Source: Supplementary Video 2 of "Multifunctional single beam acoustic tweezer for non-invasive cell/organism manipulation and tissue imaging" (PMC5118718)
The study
The authors build a small, tightly focused 60 MHz ultrasound transducer (focal length/aperture 0.6; aperture 1.6 mm, focal length 1.0 mm) and test what its beam does to single red blood cells and to fertilized zebrafish eggs; they also test it for imaging rat aorta.

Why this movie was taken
It is the zebrafish egg test. A fertilized egg with a live embryo, transparent and on average 1.6 mm across, is in water above an acoustically transparent mylar film. The transducer is on a motorized stage that moves it perpendicular to the beam axis. It is off in part of the movie and on in part (32 V peak-to-peak, 0.2% duty cycle, 1 kHz pulse repetition). Single grey-scale microscope view, no fluorescent marker; genotype not given. In the matching figure, the bright circular shape is the projection of the transducer. Recorded at 10 frames/s; playback speed unknown. No clock or scale bar in the frames shown.

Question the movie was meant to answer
Does the ultrasound beam affect the position of the egg, and how does the egg's position relate to that of the transducer?

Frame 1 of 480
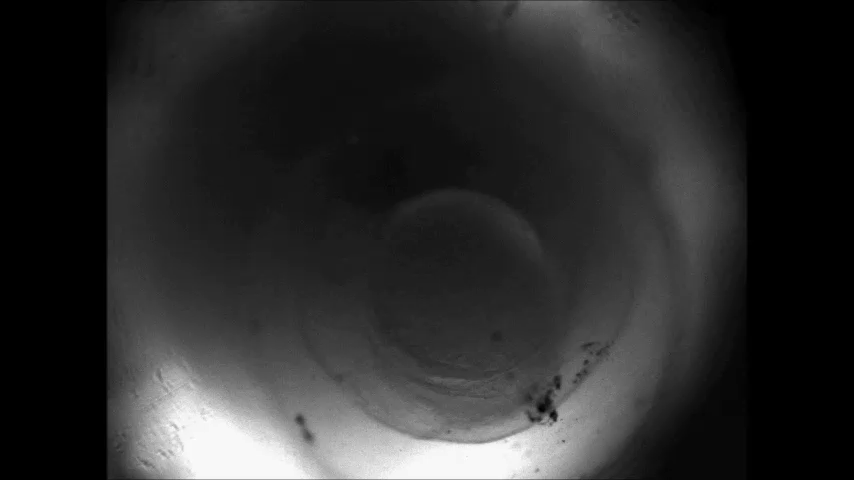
The system is a fertilized zebrafish egg, a living embryo on its yolk inside a nearly spherical chorion. In zebrafish generally, the chorion is a tough, acellular protein coat that lifts off after fertilization, leaving a fluid-filled perivitelline space that cushions the embryo. The egg is slightly denser than water and cannot swim, so it should settle and move only if pushed, apart from possible twitching once muscles form.

The experiment asks whether sound can supply that push. At 60 MHz the wavelength in water is about 25 µm, far smaller than the egg, so the chorion, fluid, yolk and embryo could each reflect, refract or absorb the beam and take up momentum. Whether that holds, draws or repels the whole egg is the open question.

Here the chorion's edge is only a faint, wide circle, and dark particles, probably debris, stick to its surface and can report rotation. The rounder yolk inside is about 0.4 times as wide, or roughly 0.6 mm if this egg is the average 1.6 mm. The thin curved line below the yolk lies well inside the chorion's edge, so with the bands beside it it is probably the margin of the embryo; the stage is not resolvable. The broad bright zones probably come from the transducer and illumination. The egg looks intact, but one frame cannot show whether it is moving or the beam is on.

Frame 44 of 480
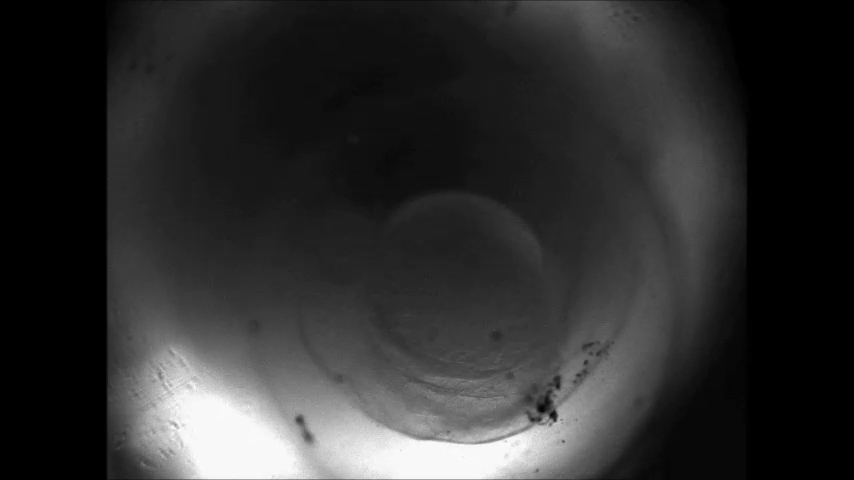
The embryo makes one brief movement inside an egg that otherwise stays at rest for about 4 s, if every recorded frame is kept. At about 3.4 s the yolk, the bands below it and the thin line bounding them shift together by roughly 0.5% of the egg's diameter within 0.2 s, away from the side bearing the chorion's particles. The chorion and its particles do not move at all, and the light is steady at that moment, so this is probably a weak twitch rather than an optical effect or a knock to the dish. In zebrafish the first spontaneous tail coils come with muscle innervation at about 17 h after fertilization (PMC8374338). The contents have eased back by the end, although part of that return overlaps a change in the light.

The chorion itself neither drifts nor rotates relative to pits on the film outside it. The late shift in background light may mean the transducer has begun to move. If so, the egg is not yet following it, as expected with the beam off, when its weight and contact with the film would hold it. A beam that is on but too weak or poorly placed to move it would look the same.

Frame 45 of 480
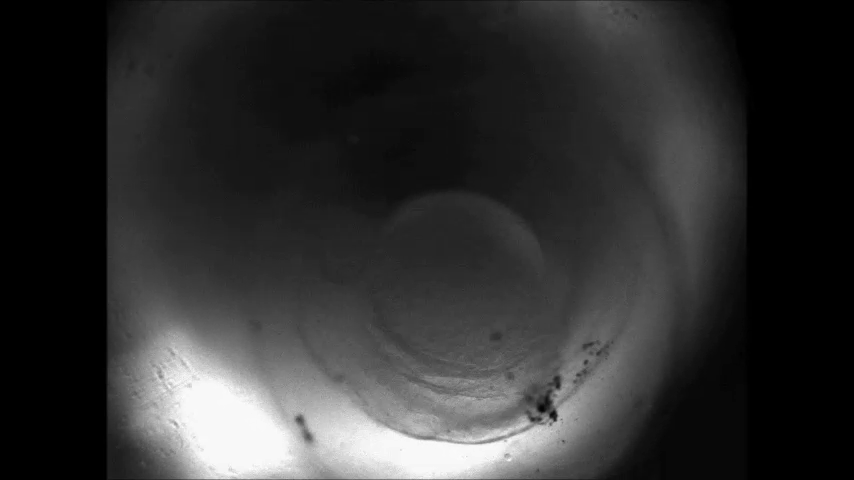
The egg still does not respond. Its chorion, the particles stuck to it and the spots over the yolk and embryo all keep their places relative to pits on the film outside the egg, so it has neither slid nor turned, and nothing inside shows another twitch. The yolk's upper rim looks slightly different, but by far less than in the earlier jerk and only as the light changes.

What changes is the light around the egg: the bright and dark zones shift slightly while the egg stays put. This modestly supports the earlier guess that the transducer is moving, although a change in lighting is not excluded. If it is moving, the egg is not yet coupled to it, which fits a beam that is off. One frame, about 0.1 s at the recording rate, is a weak test, because a body about 1.6 mm across in water needs roughly that long to pick up speed, so a gentle pull just begun could be missed.

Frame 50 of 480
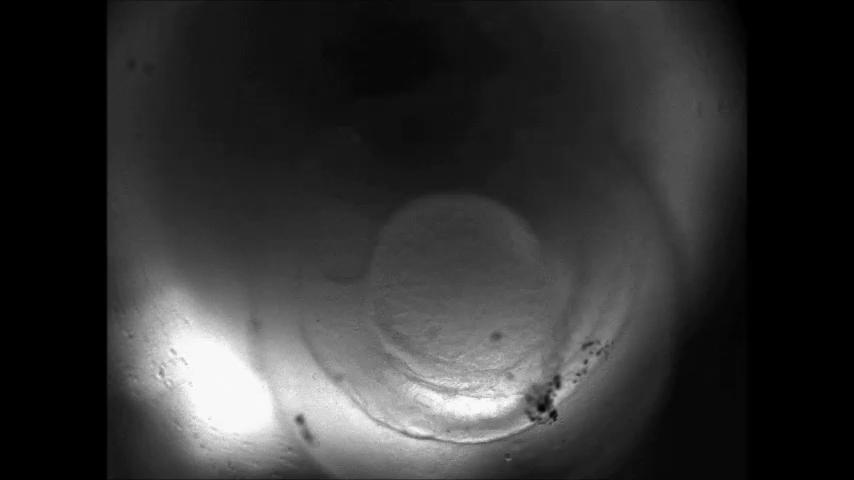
The egg still stays put while the illumination pattern sweeps past it in two bursts with a short pause between them. The chorion, its attached particles and the dark spots over the yolk keep their places relative to pits on the film, while the bright patch beside the egg shifts and light spreads under the yolk and embryo. This stepwise motion strengthens the idea that the transducer is moving on its stage, though the lamp could still be the cause. About 0.5 s at the recording rate is a better test than the last single frame, since an egg pulled by the first burst should have begun to slide visibly. The simplest reading is that the beam is off, but a weak or misplaced beam remains possible.

The better-lit egg shows more of the yolk and embryo's outline and a faint rounded lobe beside it, inside the chorion. The lobe emerges as the light changes and then holds its position, so it is probably existing structure, perhaps embryo, rather than growth or a twitch.

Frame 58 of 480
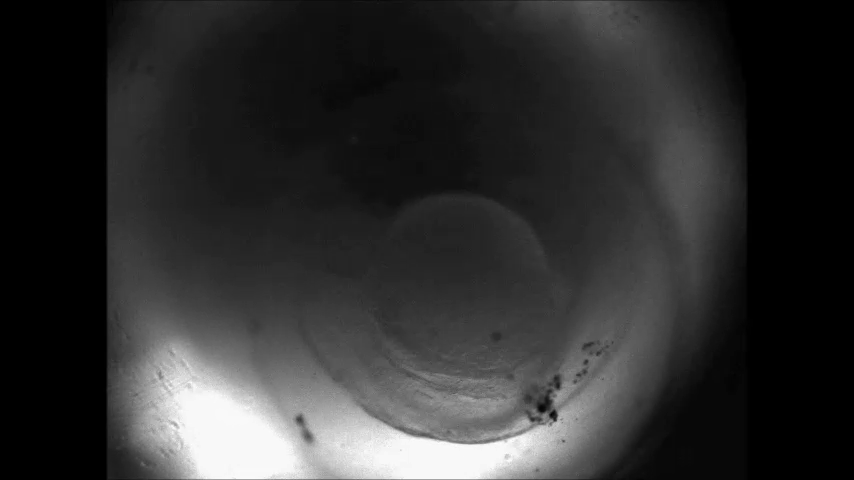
The egg remains at rest, now through a larger and quicker change in its surroundings. Over about 0.8 s at the recording rate, the light pattern creeps at first and then jumps in the last few frames: shadow spreads over the yolk and embryo while the bright zone retreats below them. The chorion's attached particles still hold their places relative to pits on the film, with no slide or turn. If the transducer is casting this pattern, as seems increasingly likely, its motion alone does not drag the egg through stirred water, at least at this speed. Weight and contact with its support are probably enough to hold it. That fits a beam that is off, though the frames cannot confirm this.

The lobe beside the yolk fades as the shadow returns, without visibly retracting, which supports the earlier reading that it is existing structure revealed by light. No sudden jerk like the first one is visible.

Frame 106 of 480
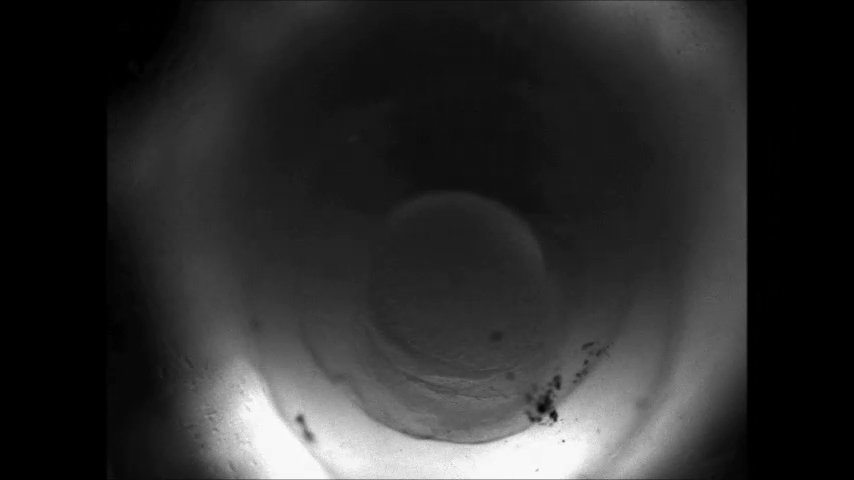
The egg stays at rest while the light pattern sweeps one way across it, reverses, and passes its starting position. Through about 4.8 s at the recording rate, the chorion's attached particles and the dark spot over the yolk keep their places relative to pits on the film. A to-and-fro sweep fits a transducer on a motorized stage better than a drifting lamp. The egg therefore follows the presumed transducer in neither direction, nor does it roll, so no trapping or dragging force overcomes its weight and contact with its support. This is what a beam-off control should look like, though the beam's state is still not shown.

At the turning point, curved layers appear beside the yolk inside the chorion, while the bands along its lower margin fade. The bands return as the light comes back, so this is probably refraction through fixed, transparent structure rather than embryonic movement. No sudden jerk is evident.

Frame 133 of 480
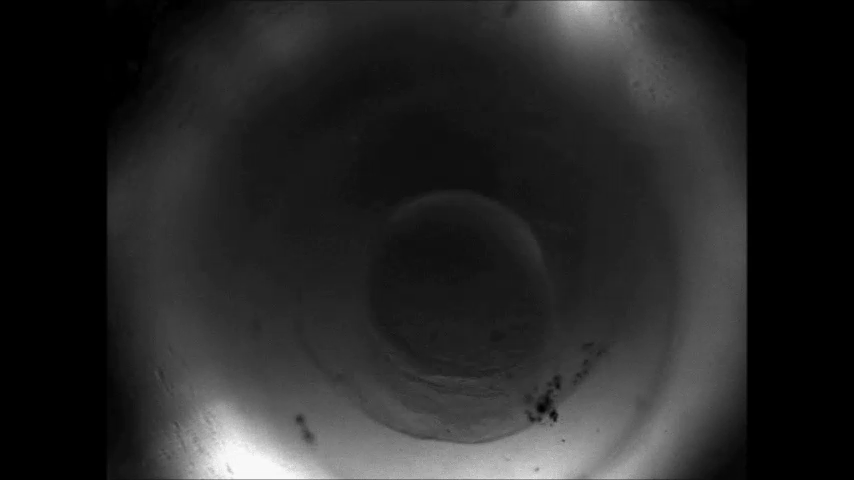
The egg still does not move, even as the presumed transducer shifts to lie more centrally over it. Over about 2.7 s at the recording rate, the light pattern drifts slightly, turns back, creeps the other way, then jumps within the last few frames toward the side bearing the chorion's particles. The chorion, its particles and the yolk and embryo all keep their places relative to pits on the film.

The light now forms a more complete ring around a dark centre, which fits the transducer's circular projection better than a drifting lamp. Closer alignment makes a misplaced beam a weaker explanation for the egg's stillness, although the ring need not mark the focus exactly. The beam is probably still off, with weight and contact holding the egg, and the quick jump again produces no visible drag through the water.

The spots over the yolk fade in the deeper shadow without moving, and no twitch is visible.

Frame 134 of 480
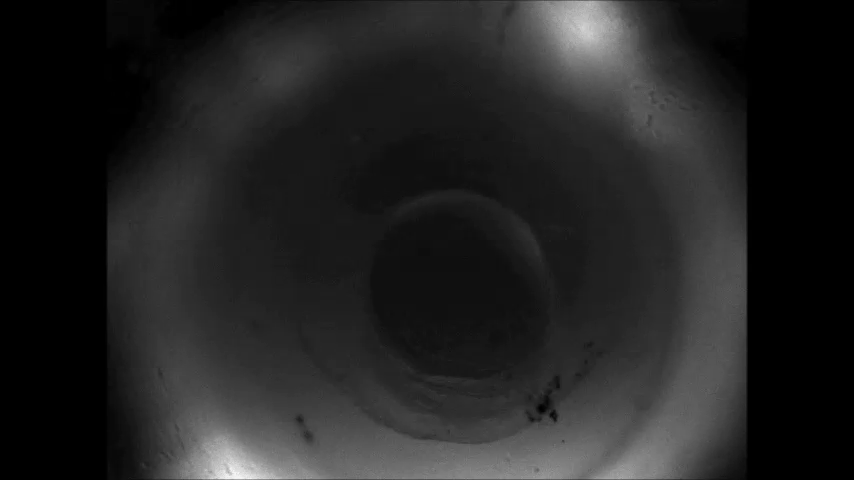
The egg still does not respond as the presumed transducer continues its quick shift toward the side bearing the chorion's particles. The whole light pattern moves another step in that direction, while the chorion, its attached particles and the yolk and embryo keep their places relative to pits on the film. The egg neither slides nor rolls, so its weight and contact with its support probably still hold it, as expected with the beam off. This single step, about 0.1 s at the recording rate, adds little on its own, because a pull just beginning might not yet have produced a visible slide.

The yolk and embryo look darker and more sharply outlined against the surrounding perivitelline fluid, but their margin has the same size and shape. Deeper shadow over a fixed, refracting body explains this better than contraction or any change in the tissue.

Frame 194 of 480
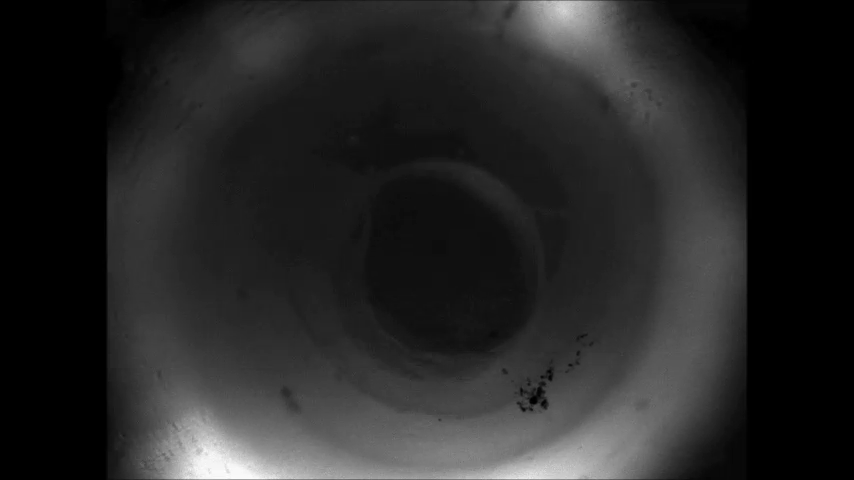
The whole egg moves for the first time. It stays still while the presumed transducer makes another sweep away and back. Then, at about 17.6 s at the recording rate and with the light ring standing still, the egg shifts by about 6% of its diameter within a few tenths of a second and does not return. The yolk and embryo go toward the ring's dark centre. About 1 s later the ring steps sideways and the egg follows, 0.1–0.2 s behind.

Earlier sweeps left the egg still, so stirred water is an unlikely cause. More probably the beam has come on and the egg, by scattering and absorbing sound, is drawn toward a preferred place under it; the beam's state is not shown. The egg mainly rolls: the chorion's outline and a mark on its rim travel far, the particle cluster much less and the speck over the yolk hardly at all, as expected for points near the contact with the support.

The embryo also jerks inside a motionless chorion at about 15.7 and 17.3 s, by roughly 0.5% of the egg's diameter, the first time easing back in about 1 s. These are probably weak twitches. The second comes just before the roll and might have helped free the egg, but similar earlier jerks did not move the chorion.

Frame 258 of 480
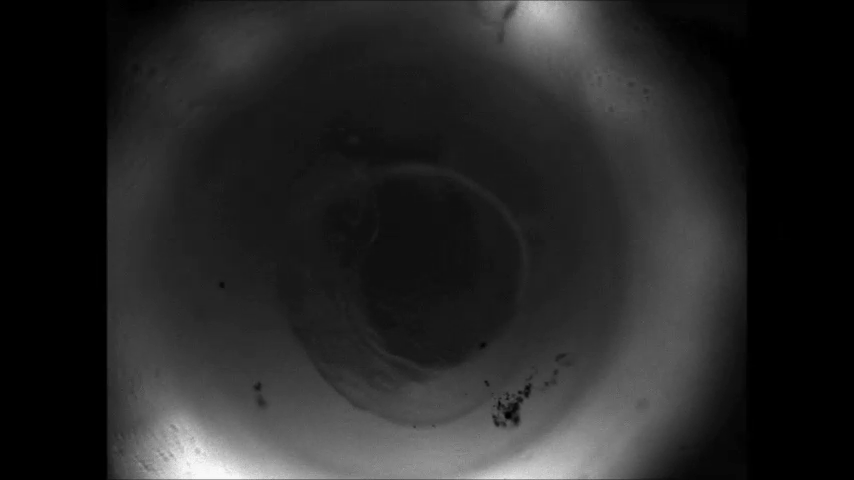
The egg now follows the presumed transducer in both directions, the best evidence so far that sound is holding it. As the light ring moves one way over about the first 3 s, at the recording rate, the chorion's particles and the yolk move with it. After the ring turns back the egg briefly stays near its far point, then partly returns, and barely advances in the last second although the ring keeps moving. The egg's path is shorter than the ring's, so the coupling is loose: probably a broad pull toward the beam axis works against friction and water drag. The beam's state is still not shown.

The egg also rolls. Particles on one side of the chorion blur at the far point while marks on the opposite side sharpen, which favours rolling over simple lifting.

The roll and changing light expose a curved, striated band hugging the yolk, ending beside a rounded structure: probably the embryo's trunk and head, though the striations cannot be called somites. No independent twitch is visible.

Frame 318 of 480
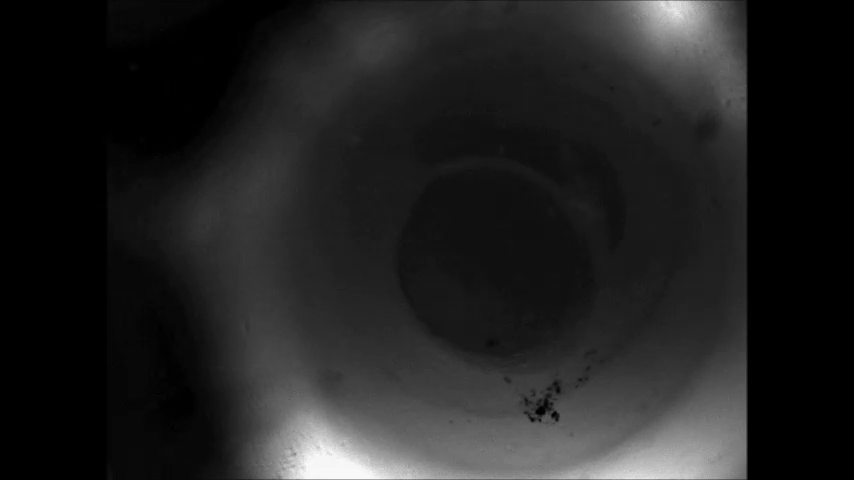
The egg resumes its return, still following the presumed transducer by rolling. Over about 6 s at the recording rate, the light ring advances in small steps, faster in the last 2 s. The chorion's outline covers about four-fifths of the ring's travel, the yolk about half and the particle cluster about a quarter, as expected if the cluster sits low on a rolling egg. The egg falls behind as the ring speeds up, by about 5% of its diameter, which fits a pull that must overcome drag and support contact.

The largest single shift does not accompany a step. About 0.8 s before the end, just after the ring has paused, the yolk and chorion jump within 0.2 s, partly across the ring's path, by about 4% of the egg's diameter for the yolk. Stored pull released when friction gives way could do this; a kick from the embryo could have triggered it.

Marks on the chorion's trailing side blur and shift inward, reversing their earlier sharpening. The trunk-like band and head-like structure fade, and a dark crescent appears beside the yolk on the leading side. This is probably embryo brought into view by the roll, although refraction or turning inside the chorion could contribute.

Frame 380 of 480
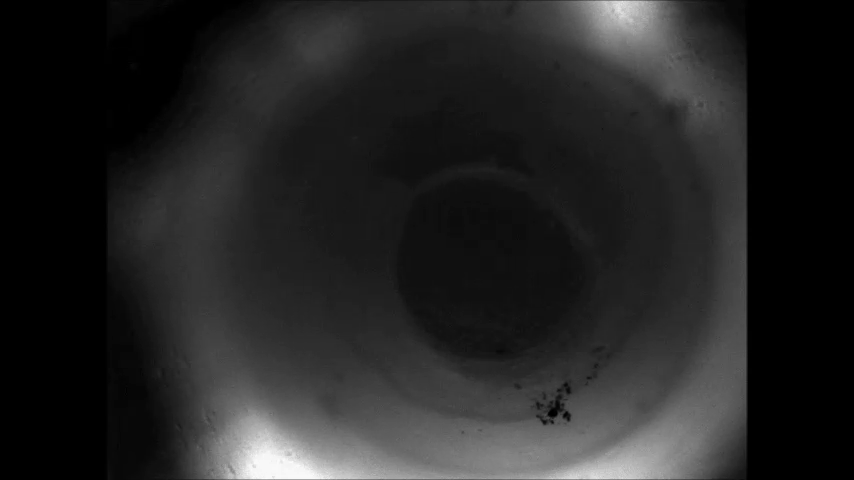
The egg follows the presumed transducer out and back again, and mostly by rolling. Over roughly the first 3 s at the recording rate, the ring moves toward the side where the embryo lies, and the chorion's outline goes almost as far. The yolk and particle cluster travel less than half as far, as expected for contents hanging low and particles near the contact of a rolling ball. The egg often moves after each step: one of its largest shifts begins about 0.2 s after the ring has stopped. The ring then reverses and the egg follows. By the end the ring has passed well beyond its starting position, and the yolk and outline have passed theirs by less, while the slow-moving particles remain slightly short. A sideways pull toward the beam, working against drag and contact with the support, would explain this tracking; the beam's state is still not shown.

A mark on the chorion's opposite side sharpens near the far point and blurs on the return, supporting a reversible roll. Meanwhile the inner body broadens, exposing layered structure and a dark lobe beside the yolk, probably embryo, then regains nearly its original outline. This fits a changing view, helped by refraction, better than yolk deformation. No separate twitch can be told from the egg's own motion, and the chorion and yolk look intact.

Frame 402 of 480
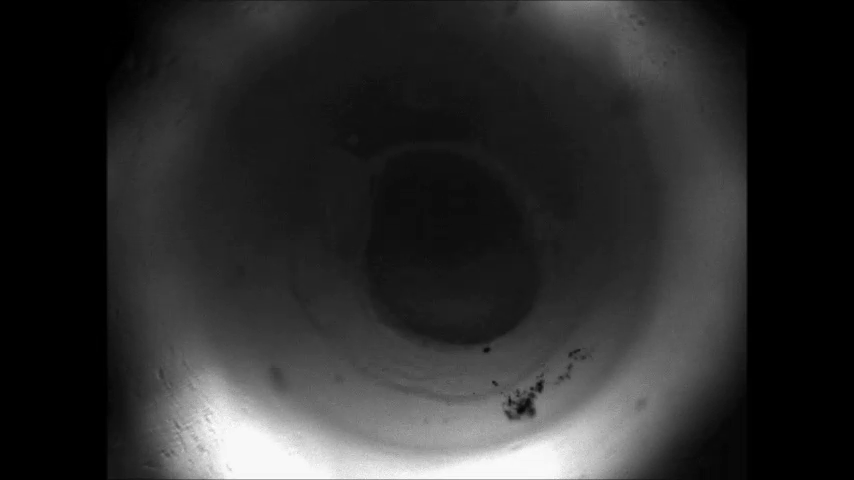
The egg now follows the presumed transducer around a corner, so its pull works along more than one direction. In roughly the first second at the recording rate, the light ring moves sideways in steps and the chorion's outline goes about as far, the yolk and particles rather more than half as far, against pits on the surroundings that stay fixed. Part of this comes while the ring pauses, so the egg is still catching up. The ring then nearly stops and so does the egg, without obvious coasting, as expected if water drag and support contact damp it. In the last half second or so the ring turns away from the side bearing the particles, and the egg follows within 0.1–0.2 s. A pull toward the beam axis from several sides explains this better than a one-way push, though the beam's state is still not shown.

Rolling continues: in the turn the yolk travels about twice as far as the particles, and a speck at its margin separates from it. The elongated mark on the chorion's rim sharpens, then blurs. The yolk's flatter outline and fading bright rim probably reflect the changed view. No independent twitch is visible.

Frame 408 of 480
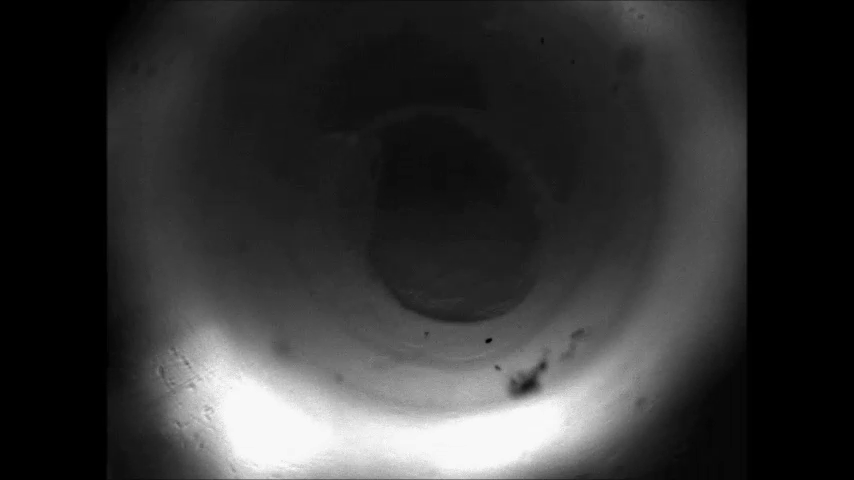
The egg keeps following the presumed transducer away from its former particle-side position, but about 0.1–0.2 s behind. Over about 0.6 s at the recording rate, the ring steps, pauses for about 0.3 s, then steps again in the last frame. The egg is fastest as the ring stops, keeps moving well into the pause, and has hardly answered the last step. The chorion's outline covers about as much ground as the ring, the yolk about three-quarters and the main particle cluster a little under half, while faint spots on the surroundings stay fixed. A short delay followed by slowing fits a sideways pull that water drag and support contact quickly damp; the beam's state is still not shown.

The motion is again partly a roll. The cluster blurs as it leaves focus, yet the dark speck beside the yolk stays sharp and moves less than half as far as the cluster, and the yolk uncovers a second slow-moving speck. In a rolling ball, points near the contact move least, so these specks probably sit on the chorion close to its support, not on the yolk.

Fine streaks appear along the yolk's lower margin in the last frame, probably through changed view and light. No independent twitch is visible.

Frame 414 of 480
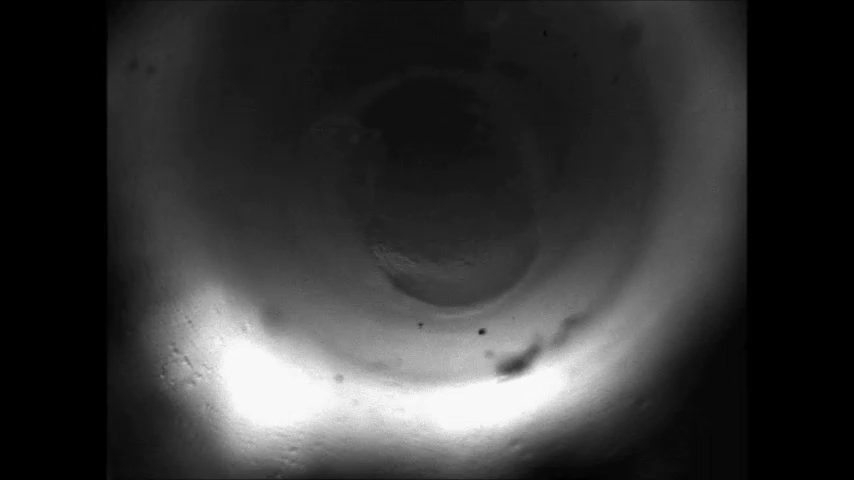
The egg makes another move with the presumed transducer and again finishes after it. The ring travels for only the first 0.2 s at the recording rate, away from its former particle-side position, while the egg keeps going for about 0.2 s more before it stops, with spots on the surroundings staying fixed. It then holds still without springing back, as expected for a body drawn toward the beam and damped by water and support contact. In the last frame the ring steps again and the egg has barely begun to answer. The beam's state is still not shown.

The particle cluster smears out of focus and moves about twice as far as the sharp specks below the yolk. This supports the reading that those specks sit on the chorion near its support, and that the egg is rolling.

A streaked layer is uncovered along the yolk's lower flank during the move, then persists at rest. That fits fixed structure turned into view, perhaps embryo or yolk surface, better than a contraction, although refraction may contribute. No twitch is evident.

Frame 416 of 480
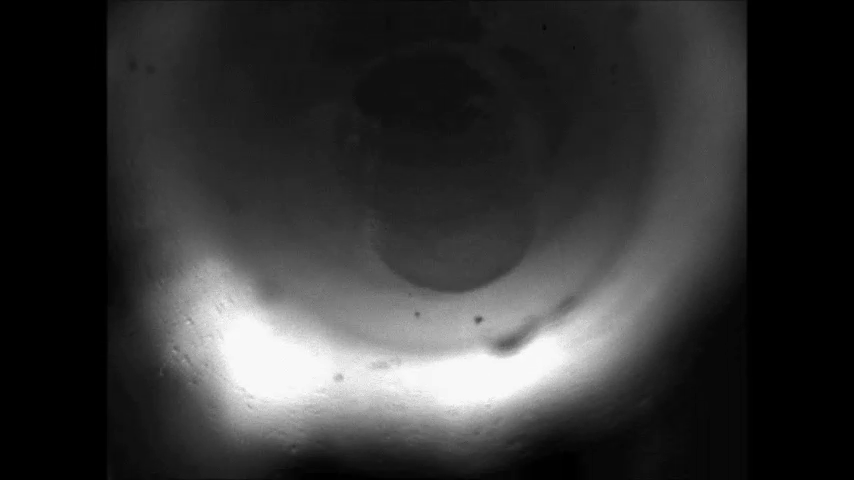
The egg now answers the presumed transducer's latest move, catching up from slightly behind. Over about 0.2 s at the recording rate, the light ring continues away from its former particle-side position. The yolk and the chorion's outline move less than the ring in the first step and more than it in the second, so over the two steps they cover about as much ground as the ring, while spots on the surroundings stay fixed. Such a lag fits a pull that must overcome the egg's inertia, water drag and support contact, but two steps are thin evidence, and the beam's state is still not shown.

The specks below the yolk now soften and move a little under half as far as the yolk, while the particle cluster moves nearly as far as the yolk. If the specks sit near the support, rolling is probably lifting them away from the contact point, though sliding or slight lifting could contribute. The streaked layer fades within these two steps, leaving a smooth outline, so its visibility depends on view and refraction. No separate twitch is evident.

